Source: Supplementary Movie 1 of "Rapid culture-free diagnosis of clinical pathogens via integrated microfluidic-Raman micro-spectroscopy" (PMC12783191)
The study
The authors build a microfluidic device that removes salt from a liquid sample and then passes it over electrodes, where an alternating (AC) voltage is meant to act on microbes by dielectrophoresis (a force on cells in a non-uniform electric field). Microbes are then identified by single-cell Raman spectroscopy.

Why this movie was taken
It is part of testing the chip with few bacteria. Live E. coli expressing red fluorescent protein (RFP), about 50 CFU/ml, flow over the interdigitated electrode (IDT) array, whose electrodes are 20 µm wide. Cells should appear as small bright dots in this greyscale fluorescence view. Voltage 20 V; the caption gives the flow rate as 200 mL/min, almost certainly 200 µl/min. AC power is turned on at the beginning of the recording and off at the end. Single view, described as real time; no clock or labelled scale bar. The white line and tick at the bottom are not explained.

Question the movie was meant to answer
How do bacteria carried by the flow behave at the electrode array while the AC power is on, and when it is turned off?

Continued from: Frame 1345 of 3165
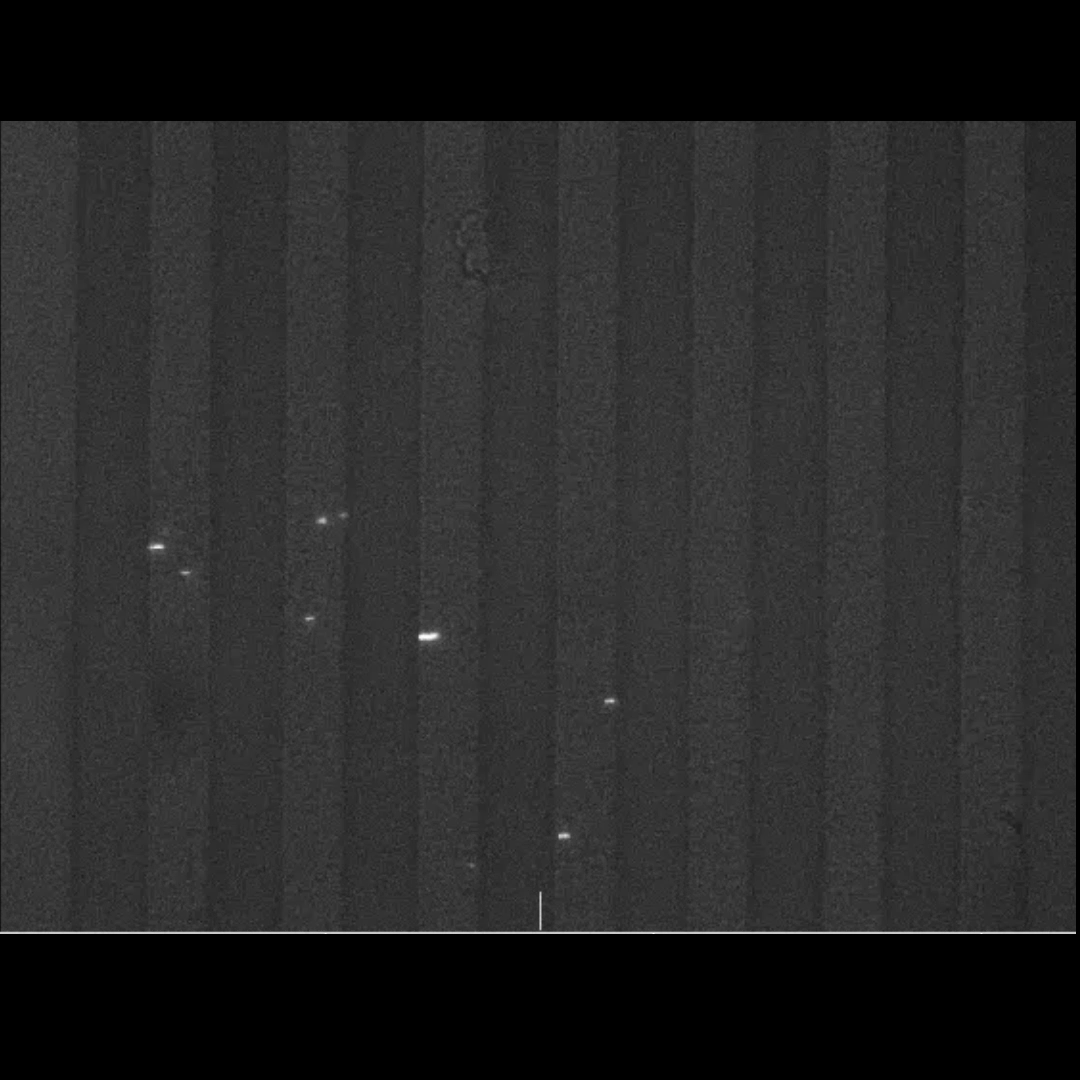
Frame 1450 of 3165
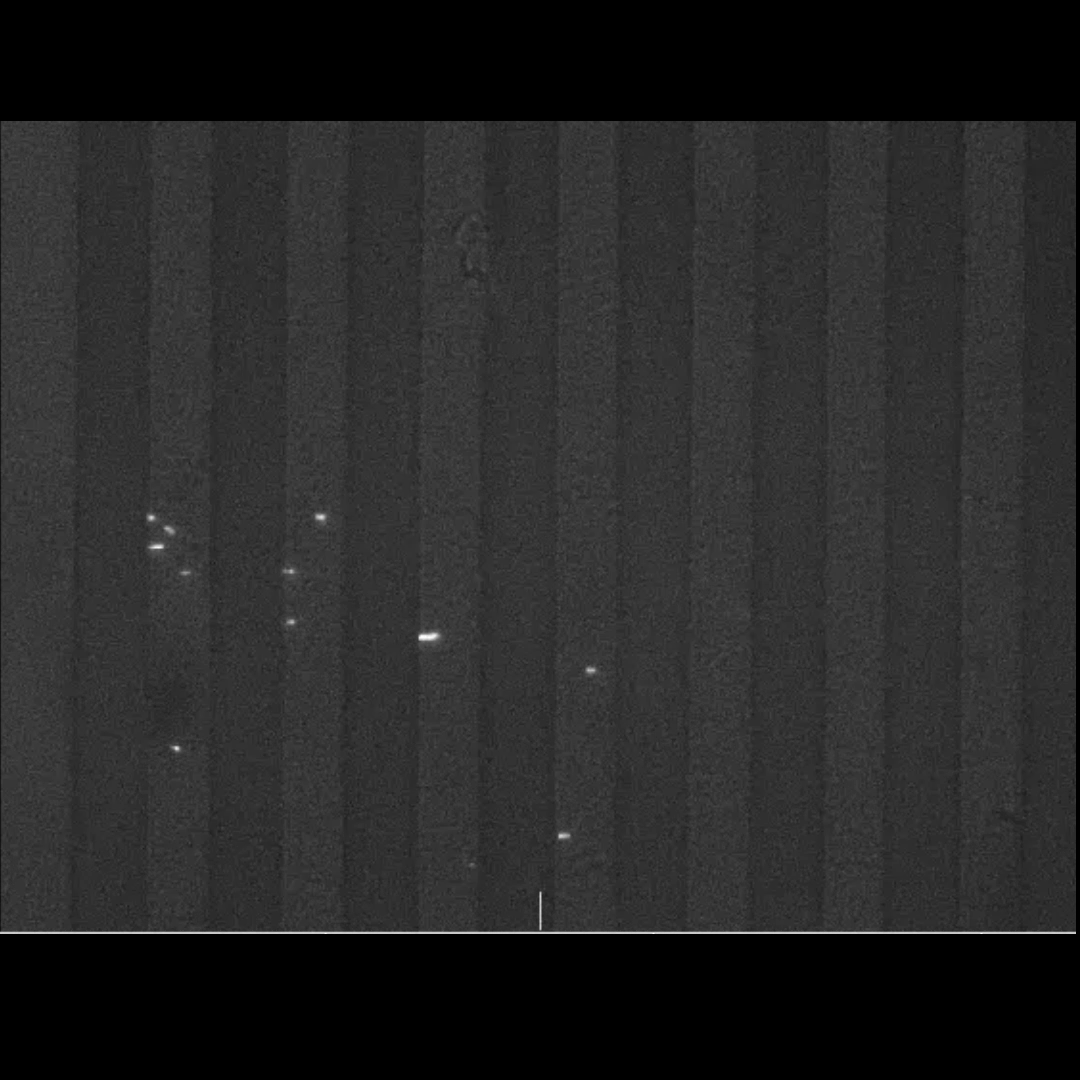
The array is capturing faster, adding four E. coli in about 100 frames and losing none of the bright ones, so eleven are now held. Two stop beside the edge cell on the first occupied stripe by frames 1351 and 1375, a third lower on that stripe by 1399, and a fourth at the near edge of the next by about 1405. The two neighbours could be cells whose polarized bodies distort the field and attract others, or simply share a good resting place; the first does not change when the second appears, so a clump breaking up is less likely. Division is unlikely in so short a time.

Five cells now sit on the first occupied stripe, then three, one and two, with none beyond. That fits flow entering from that side and being depleted, but numbers are small. The very dim spot on the third stripe fades after about frame 1390, so if it was a cell the trap lost it.

Restraint stays soft: the far-edge cell slides about 10 µm along its stripe, mostly before frame 1397, and another drifts about 6 µm to its near edge. The possible extra cell on the second stripe was probably a blended image, since one cell repeatedly shuttles between those two positions.

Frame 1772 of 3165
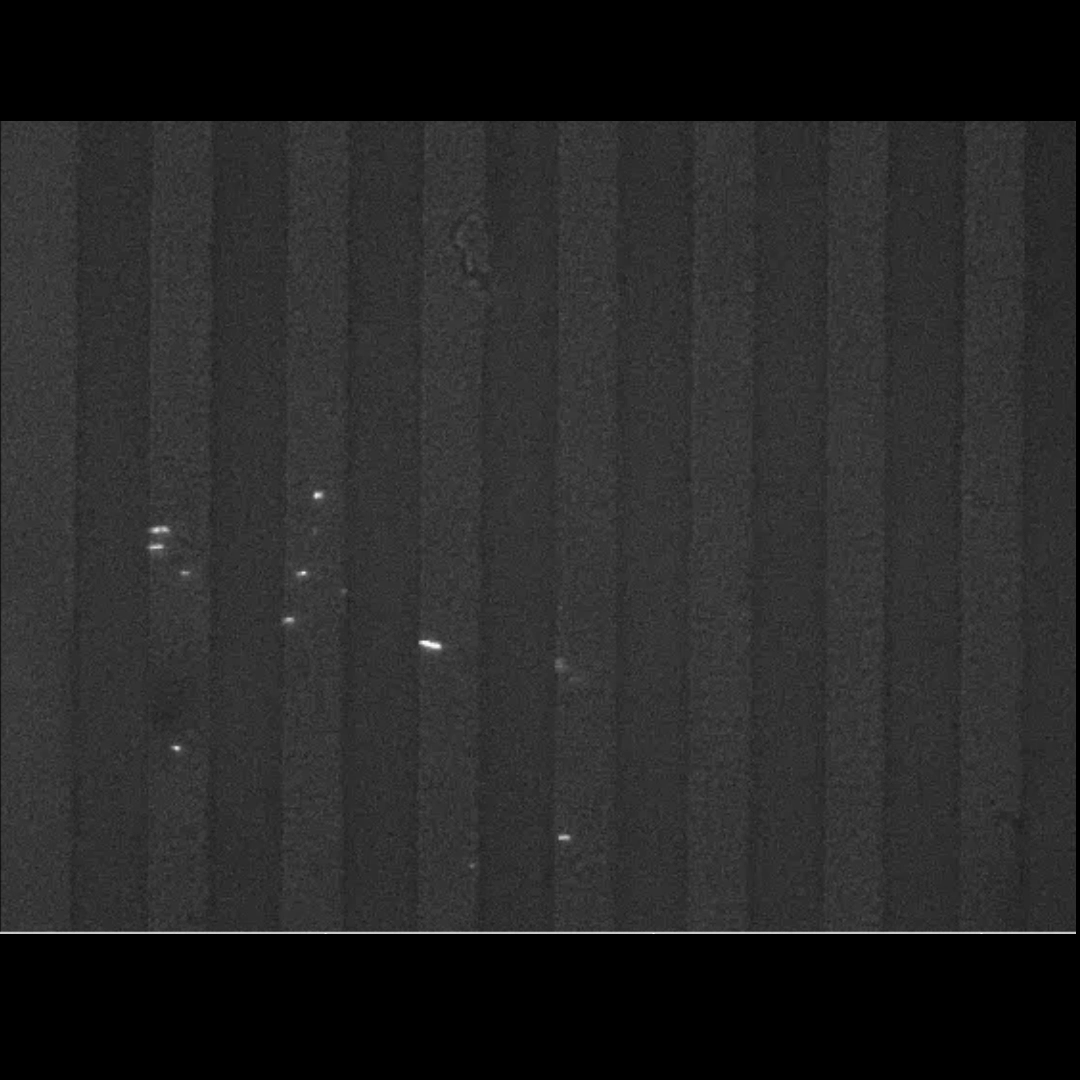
The array keeps holding its E. coli and, after a gap, catches two dim newcomers, so about thirteen are now held. No clear arrival comes through frame 1718, so the earlier burst of captures was probably chance clustering of rare arrivals rather than a stronger trap. A faint spot then appears at the far edge of the second stripe at frame 1735 and stays fixed there, and a second appears over the same stripe at 1753 and shifts about. Their separate onsets and persistence argue for cells, either dim or out of focus, rather than blended images.

The two small neighbours on the first occupied stripe, about 7 µm apart at first, touch by frame 1585, set lengthwise along the stripe. They turn by stages and by frame 1765 lie end to end across it. Polarized cells attract each other tip to tip along field lines (pearl chaining in other dielectrophoresis work), which would explain the pairing and the turn, though drifting to a shared field maximum could also bring them together.

Elsewhere motion along stripes continues: one cell on the second stripe slides about 7 µm, mostly between frames 1557 and 1611, and the longest rod creeps about 2 µm and tilts. The upper cell on the fourth stripe is now two dim smears, so it is probably moving rapidly.

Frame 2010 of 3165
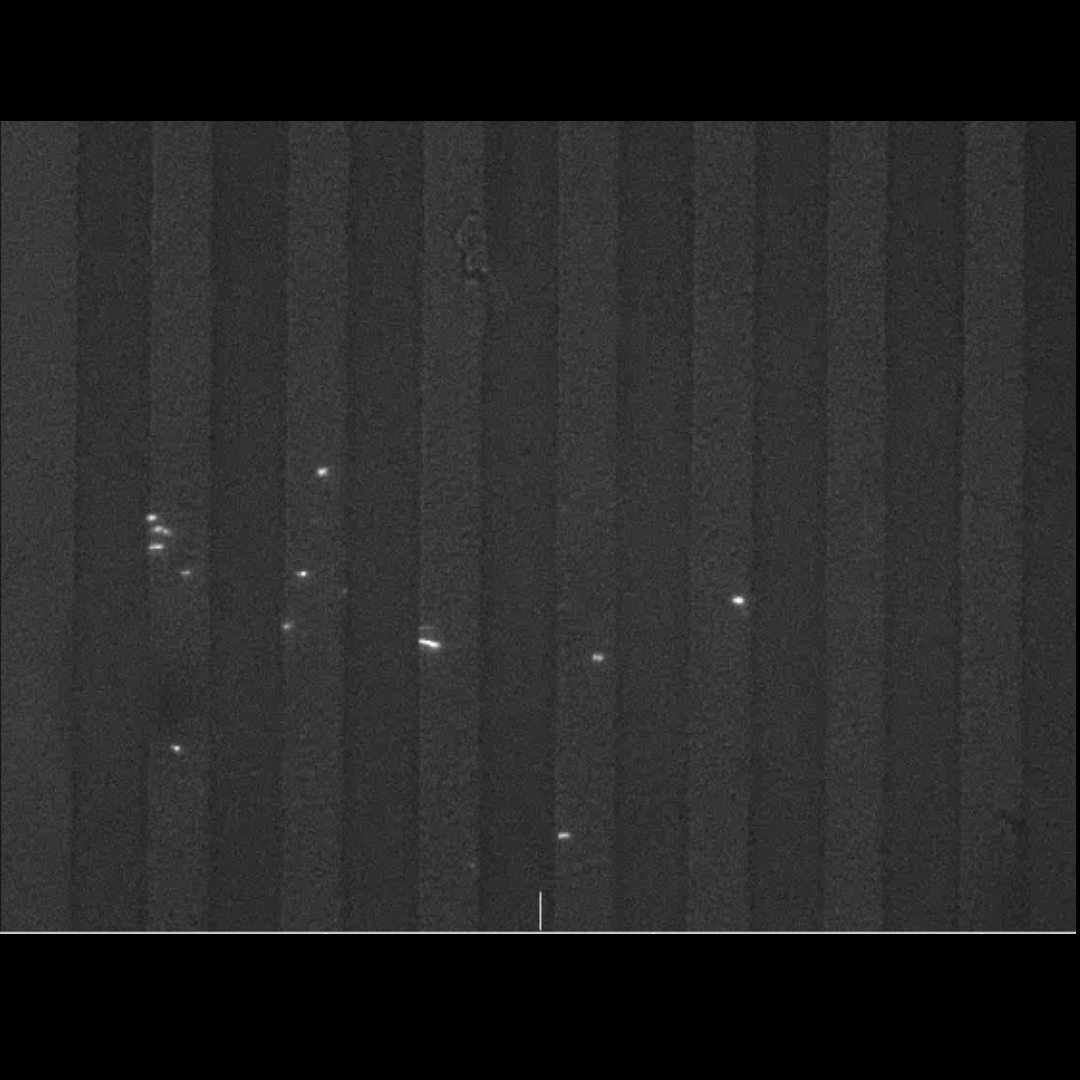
The trap is still capturing E. coli, and no clear cell escapes, so about fifteen are now held, including the two dim ones on the second stripe. One newcomer stops on the fifth stripe by frame 1945, beyond its middle, turns crosswise, and drifts about 3 µm back against the presumed flow and then forward again by frame 2010. It passed or bypassed the earlier electrodes, so single electrodes probably do not catch every cell, though its height in the channel may matter.

The other newcomer settles between frames 1970 and 1981 at the edge beside the end-to-end pair. Arrival next to trapped cells fits mutual attraction between polarized bodies, but a shared field maximum would also explain it.

The smeared cell on the fourth stripe was retained after all: it crosses from the near edge to the far edge by about frame 1831, wanders between there and mid-stripe, and holds steady from frame 1891. The uppermost cell on the second stripe jumps about 8 µm along it between frames 1812 and 1851, then stays, so weak restraint along a stripe allows quick shifts between resting places.

A faint streak beside the longest rod from about frame 1891 keeps its place and lies parallel to it, so it is probably a dim cell, though an image ghost cannot be excluded.

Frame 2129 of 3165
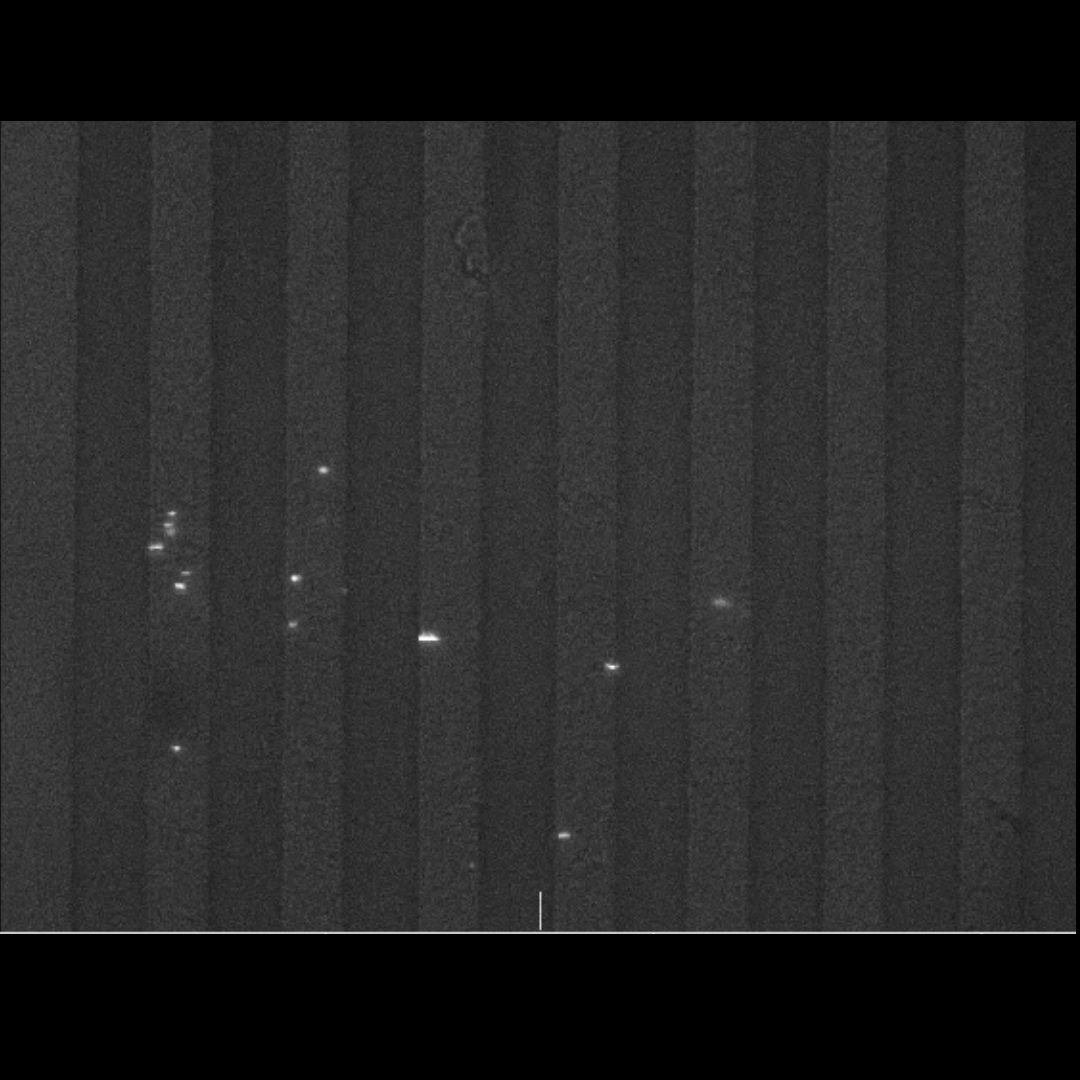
The trap retains its E. coli while they rearrange, then gains one, probably the sixteenth, which appears beside the dim cell on the first occupied stripe between frames 2109 and 2129.

Between frames 2053 and 2077 the edge cell on that stripe shifts about 7 µm inward. By 2095 the end-to-end pair has turned from across the stripe to along it, so the three form a column. This need not count against pearl chaining: the field runs across the stripes only near the edges and gaps and turns upright above an electrode, where chains in other work stand on end as flow carries them over it (PMC6187656). A shared resting zone parallel to the electrode would explain the column too.

The fifth-stripe cell moves about 11 µm toward the near edge by frame 2030 and returns by 2053, then drifts partway back, ending as a dim smear that is probably moving or out of focus. The upper fourth-stripe cell shifts about 4 µm to the far edge by frame 2089. These opposed movements again suggest swirling flow or swimming inside a holding field. The longest rod straightens crosswise after frame 2109 and the faint streak beside it is no longer separate, either covered by the rod or lost; video refreshes may sharpen such steps.

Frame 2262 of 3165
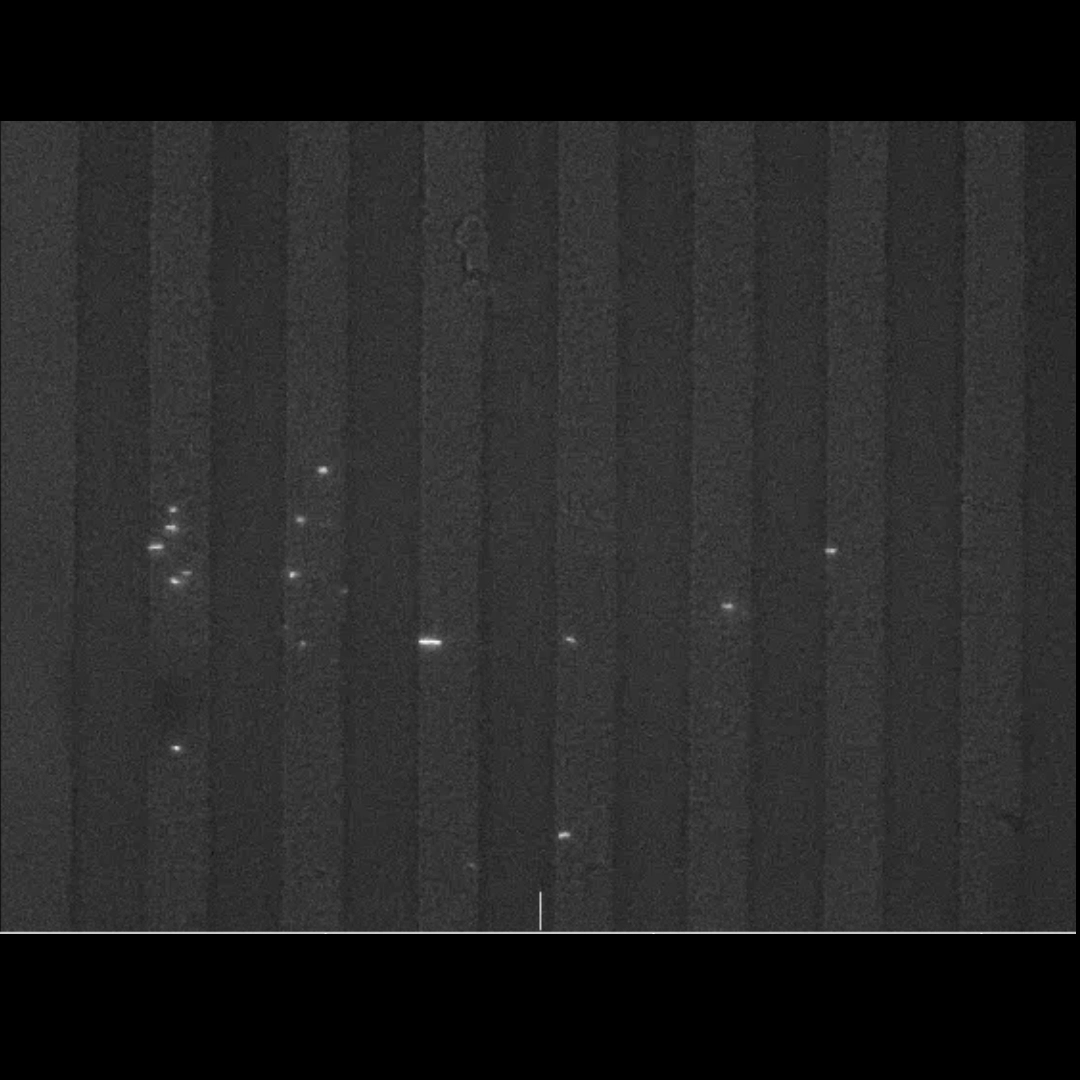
The array still recruits E. coli while its trapped cells shift, so about nineteen are probably held. One newcomer reaches the near edge of the second occupied stripe between frames 2167 and 2173, then eases a few micrometres inward. Another stops crosswise at the near edge of the sixth by about frame 2245; capture that far along fits my idea that single electrodes miss some cells. A third, much dimmer, appears at the near edge of the second stripe by frame 2203 and stays there.

The upper fourth-stripe cell crosses about 17 µm to the near edge by frame 2221, then moves back inward and ends about 9 µm along the stripe. Remaining over that electrode during such a crossing again fits swirling flow or swimming inside a broad trap. The lowest second-stripe cell also slides about 6 µm lengthwise and inward. The dim newcomer lies close to that cell's old place but is fixed at the edge, so it is probably a separate cell rather than a blended image.

The end-to-end pair now appears as one spot elongated crosswise, either realigned or overlapping, though one cell could be lost.

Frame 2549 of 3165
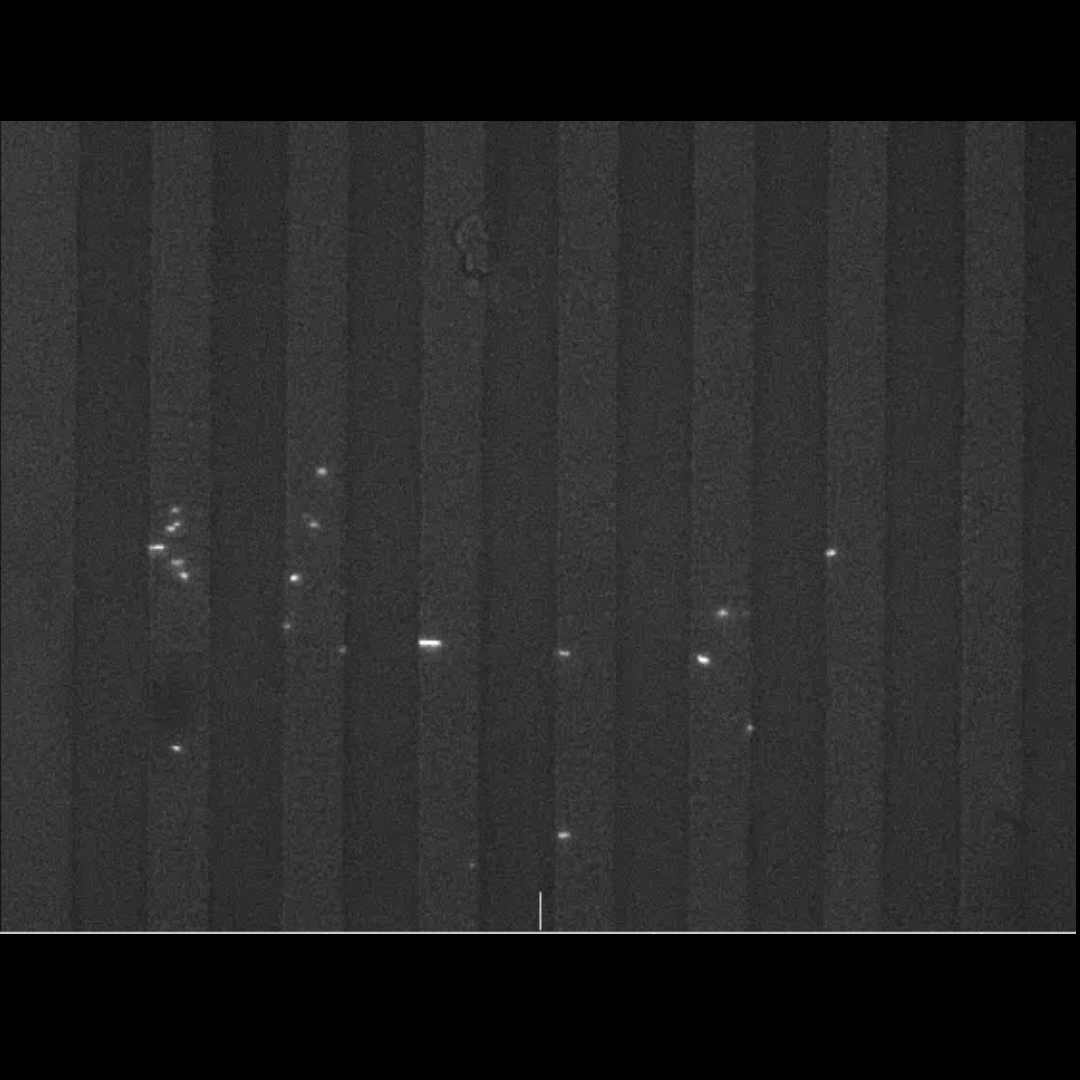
The trap still holds and recruits E. coli, adding two on the fifth stripe, so about twenty-one are held. A bright newcomer stops at its near edge by about frame 2270 and stays through 2485. At frame 2491 that place is empty and a bright cell sits at the far edge, about 14 µm across at the same level, where it dims by 2503 without moving. Because one position empties as the other fills, the newcomer probably crossed its electrode and then dimmed by tilt or depth. At frame 2539 a second bright cell stops at the near edge, roughly 22 µm along, and this is a new arrival.

On the second stripe, the lowest cell drifts about 12 µm to the far edge by frame 2453 and stops there, suggesting that both edges hold cells, and the dim cell near its old place remains at the near edge. The longest rod barely moves, so whatever shifts its neighbours is local or weaker than its hold.

The formerly end-to-end pair again shows two touching spots, so I was probably wrong to suspect a loss. There is no collective release, so nothing yet suggests power-off.

